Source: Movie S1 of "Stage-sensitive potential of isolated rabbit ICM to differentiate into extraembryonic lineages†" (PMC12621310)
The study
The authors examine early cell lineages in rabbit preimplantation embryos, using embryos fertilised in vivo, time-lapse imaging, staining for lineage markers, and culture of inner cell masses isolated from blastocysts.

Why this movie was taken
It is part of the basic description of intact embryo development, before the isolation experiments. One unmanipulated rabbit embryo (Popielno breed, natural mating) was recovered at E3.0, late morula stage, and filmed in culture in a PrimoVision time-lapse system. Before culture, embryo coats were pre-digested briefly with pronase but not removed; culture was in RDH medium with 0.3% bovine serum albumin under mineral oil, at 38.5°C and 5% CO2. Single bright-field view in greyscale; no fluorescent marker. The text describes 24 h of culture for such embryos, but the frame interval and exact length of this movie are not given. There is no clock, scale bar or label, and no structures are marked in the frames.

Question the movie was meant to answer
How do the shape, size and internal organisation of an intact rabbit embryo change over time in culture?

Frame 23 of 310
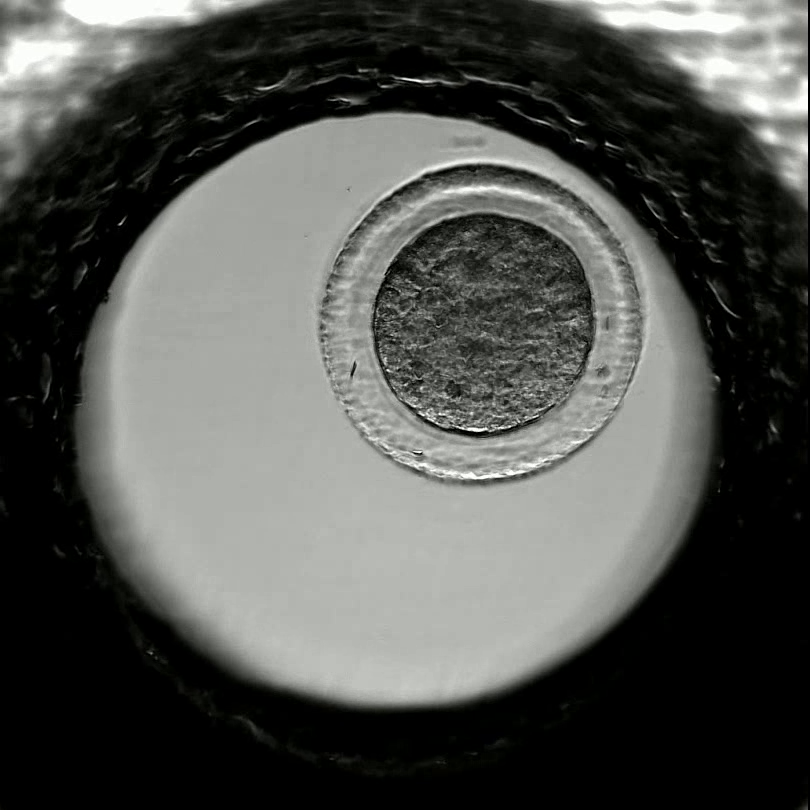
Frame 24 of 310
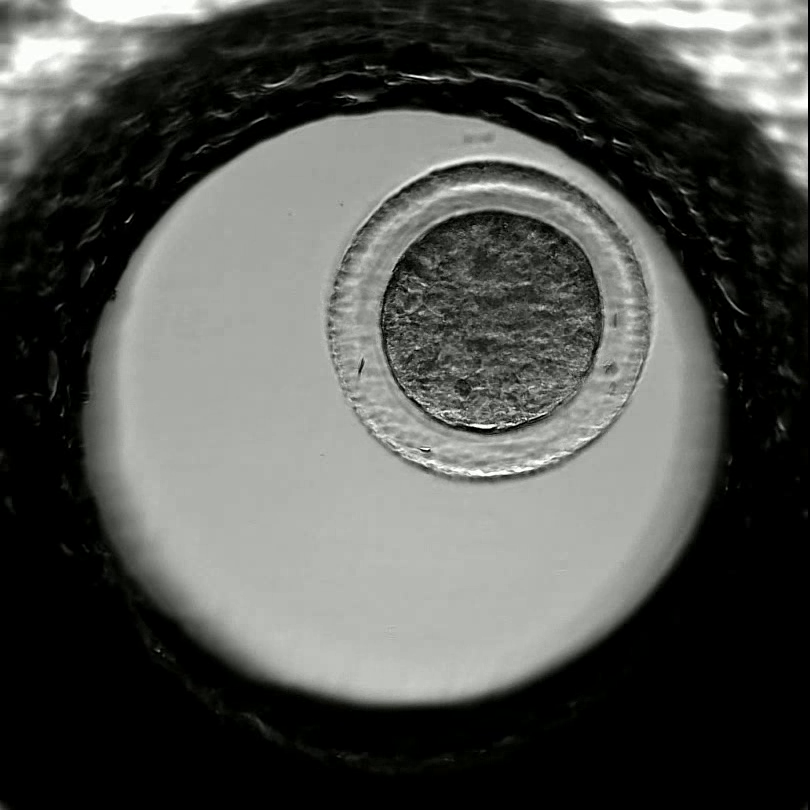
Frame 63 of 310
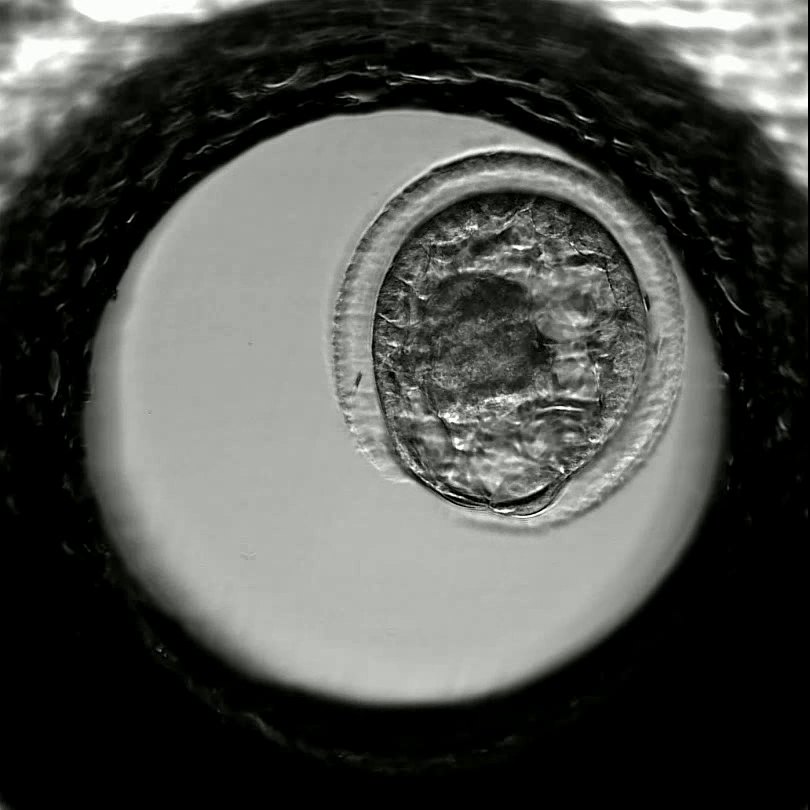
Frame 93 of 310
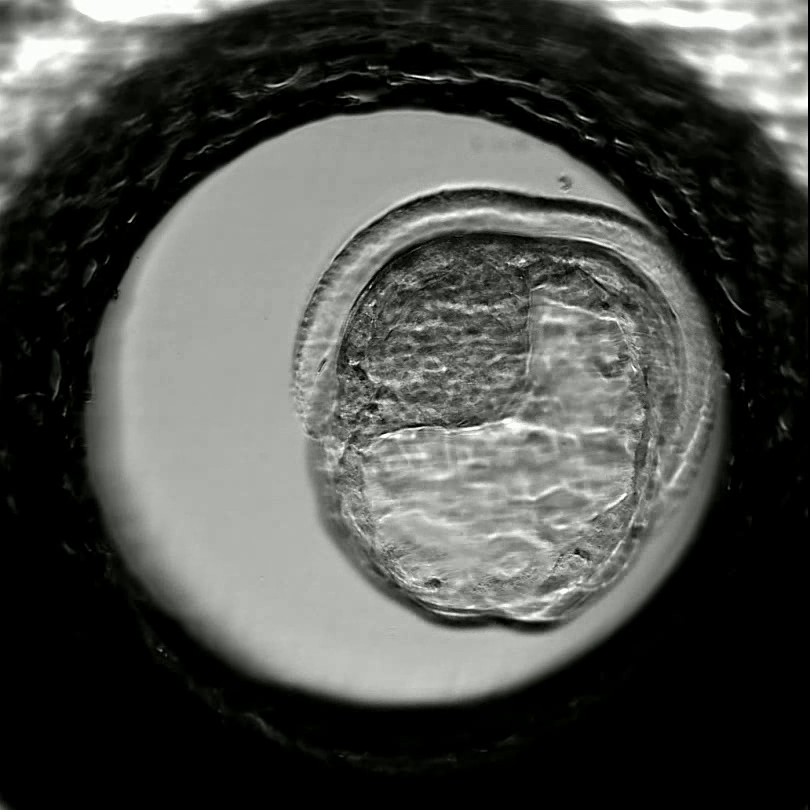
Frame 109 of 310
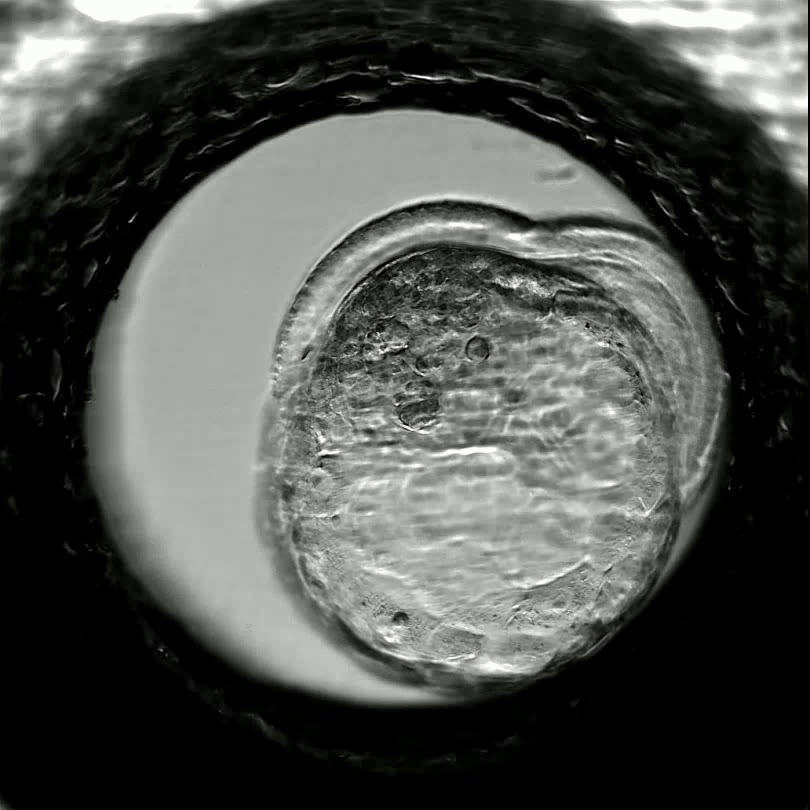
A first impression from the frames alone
The cavity opens at many sites around a nearly suspended core, which only later settles at one pole. Seen: by frames 45-53 a peripheral cell band separates from a dense core around much of its circumference. At 62-71 the core is bordered by lucent pockets on several sides and held by strands. At 80-93 the pockets behind it close and it lies broadly against the wall under the remaining coat. Established: many descriptions have one lumen displacing an eccentric inner cell mass, although mouse blastocysts also form microlumens that coarsen. Inference: the embryonic pole here may be set late, by which pocket wins and which bridges persist, not by where fluid first appears. The winning pocket lies on the side where the coat gives way at about frame 60, so coat mechanics may bias the axis.

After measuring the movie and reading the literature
Rabbit embryo cavity opens around most of core
In one filmed rabbit embryo, fluid pockets open around most of a central ball of cells that stays joined to the left wall in this view, and the ball later lies against the upper-left wall once the pocket above it closes; the authors already outline this ring-shaped cavity from the same embryo.

First, the limits: this is one intact embryo in one projection. No 3D view, valid rotation test or coat comparison was possible, so no cause is tested.

The movie shows a rabbit late morula becoming a blastocyst. From about frame 42 a peripheral band separates from a dense core. A clear fluid pocket appears at the upper right (frames 50-59), and by frame 63 fluid lies above, right of and below the core. Between core and wall, brightness rises by frame 59 in five of eight sectors, most at the upper right and top; it does not rise at left, bottom or lower right, the last two being bright from the start. At frame 63 lucent area fills 65% of the bottom sector, 30% of right and upper right, 18% of the top and 1% of the left. Thin strands tie the core to the right wall until about frame 92.

So the multi-sided opening is real, but 'nearly suspended' is too strong. In projection a dark bridge joins the core to the left wall, and the final place is the left to upper-left wall. Part of the eventual pole never visibly detached.

The pole-side pocket closes unevenly: 37% to 11% of the measured area at frames 71-73, back to 28%, 20% by 85, then 1% at 87. The fast steps match two of two partial collapses. Against a special role, it refilled after the first, was shrinking before the second, and other pockets shrank as well. Roll is not excluded.

The coat opens at the bottom at frame 60 and the bottom pocket grows sharply. But the coat was pre-digested with pronase, a slit was already there, and Fig. S2 shows eccentric inner cell masses within apparently whole coats. Opening is not required; bias is untested. The other two movies are isolated inner cell masses.

The source paper has the main observation. Figure 1B outlines this embryo's cavity as an arc, a full ring, subdivided pockets open on the left, and one cavity. The text describes bridges to a spherical inner cell mass that later flattens against one pole. Multipoint fluid appearance is established in mouse, and effects of hatching site and collapse on mouse inner cell mass form are published.

What is left is a weak lead on collapse timing, two events in one embryo. Overall this is ordinary cavitation, already plotted.

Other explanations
1. Pole chosen late by competition between pockets (first reader). Untested as a cause. FOR (1 embryo): the first clear pocket (NE) is not the largest later one (S), and an N pocket opened and closed. AGAINST: W was not visibly freed, so part of the final pole was attached throughout in projection, partly meeting the reader's own refutation test. About 20%.
2. Coat opening biases the axis. Untested; n = 1 opening. FOR: S lucency went from 0.18 at frame 59 to 0.56 at 61 as the bottom coat gave way; NE only 0.20 to 0.25. AGAINST: pronase pre-digestion may have weakened the coat; Fig. S2 embryos have eccentric inner cell masses inside apparently whole coats, so an opening is not required; a lucent slit below the core was visible at 56-59; the opening may follow the pocket. About 15%.
3. Roll of the embryo makes the core appear to settle. Not excluded: core appearance changes at 72-73 and 86-87, and core matches are poor (0.26-0.54). AGAINST: top-wall shifts are 0-4 px except 7 px at 86-87 (matches 0.59-0.74), and the left attachment persists. About 20% contribution.
4. Focus, splice or display artefact: under 5%.

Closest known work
PMC12621310 (source, opened) is nearest: same embryo, ring-shaped and subdivided cavity, bridges, final polar inner cell mass. Left over as new: only the timing of N-pocket closure (2 events, 1 embryo) and the untested coat idea. PMC6912163 (opened, passages): mouse fluid pockets arise at many sites, preferentially at the base of trophectoderm cells, and coalesce at the abembryonic pole, citing Motosugi 2005 and Dumortier 2019; mouse, not rabbit. PMC10656516 (opened, passages): physics of microlumen nucleation, fusion and collapse; vesicles. PMC3088645 (opened, passages): model in which an elongated zona biases cavity position; no rupture. PMC5383253 (opened, passages): mouse hatching site and collapse alter inner cell mass form, with cells attached opposite the hatching site after collapse in 2 blastocysts; later stage. PMC7015891 (opened, passages): mouse hatching site is non-random relative to the inner cell mass; no cause tested. PMC5675450 (opened, passages): rabbit staging and lineages; no pocket competition in the passages. PMC9366165 (not opened, abstract opening only): human cytoplasmic strings.

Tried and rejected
Otsu segmentation of the core failed before frame 60 (it took the whole embryo), so sector profiles were used. The wall-rotation correlation and its synthetic control did not run (function error); the replacement block matching was too weak to exclude a roll of the core, and no calls were left to repeat it. Bottom-edge detection fails at frames 66-67 and top-wall detection at several frames, including 59, 61-62, 85 and from 92. Sector masks are hand-set ellipses interpolated between key frames, so falls at collapses are approximate. A third retraction at 95-96 (649 to 620 px) came after the pocket had gone and cannot test the link. Frame interval was not derived: Fig. 1B time labels do not map evenly onto frames. Dumortier 2019 and Motosugi 2005 were not opened; they are known only through citing papers. Fig. 1B was seen early, before the measurements, so they were not blind to it.

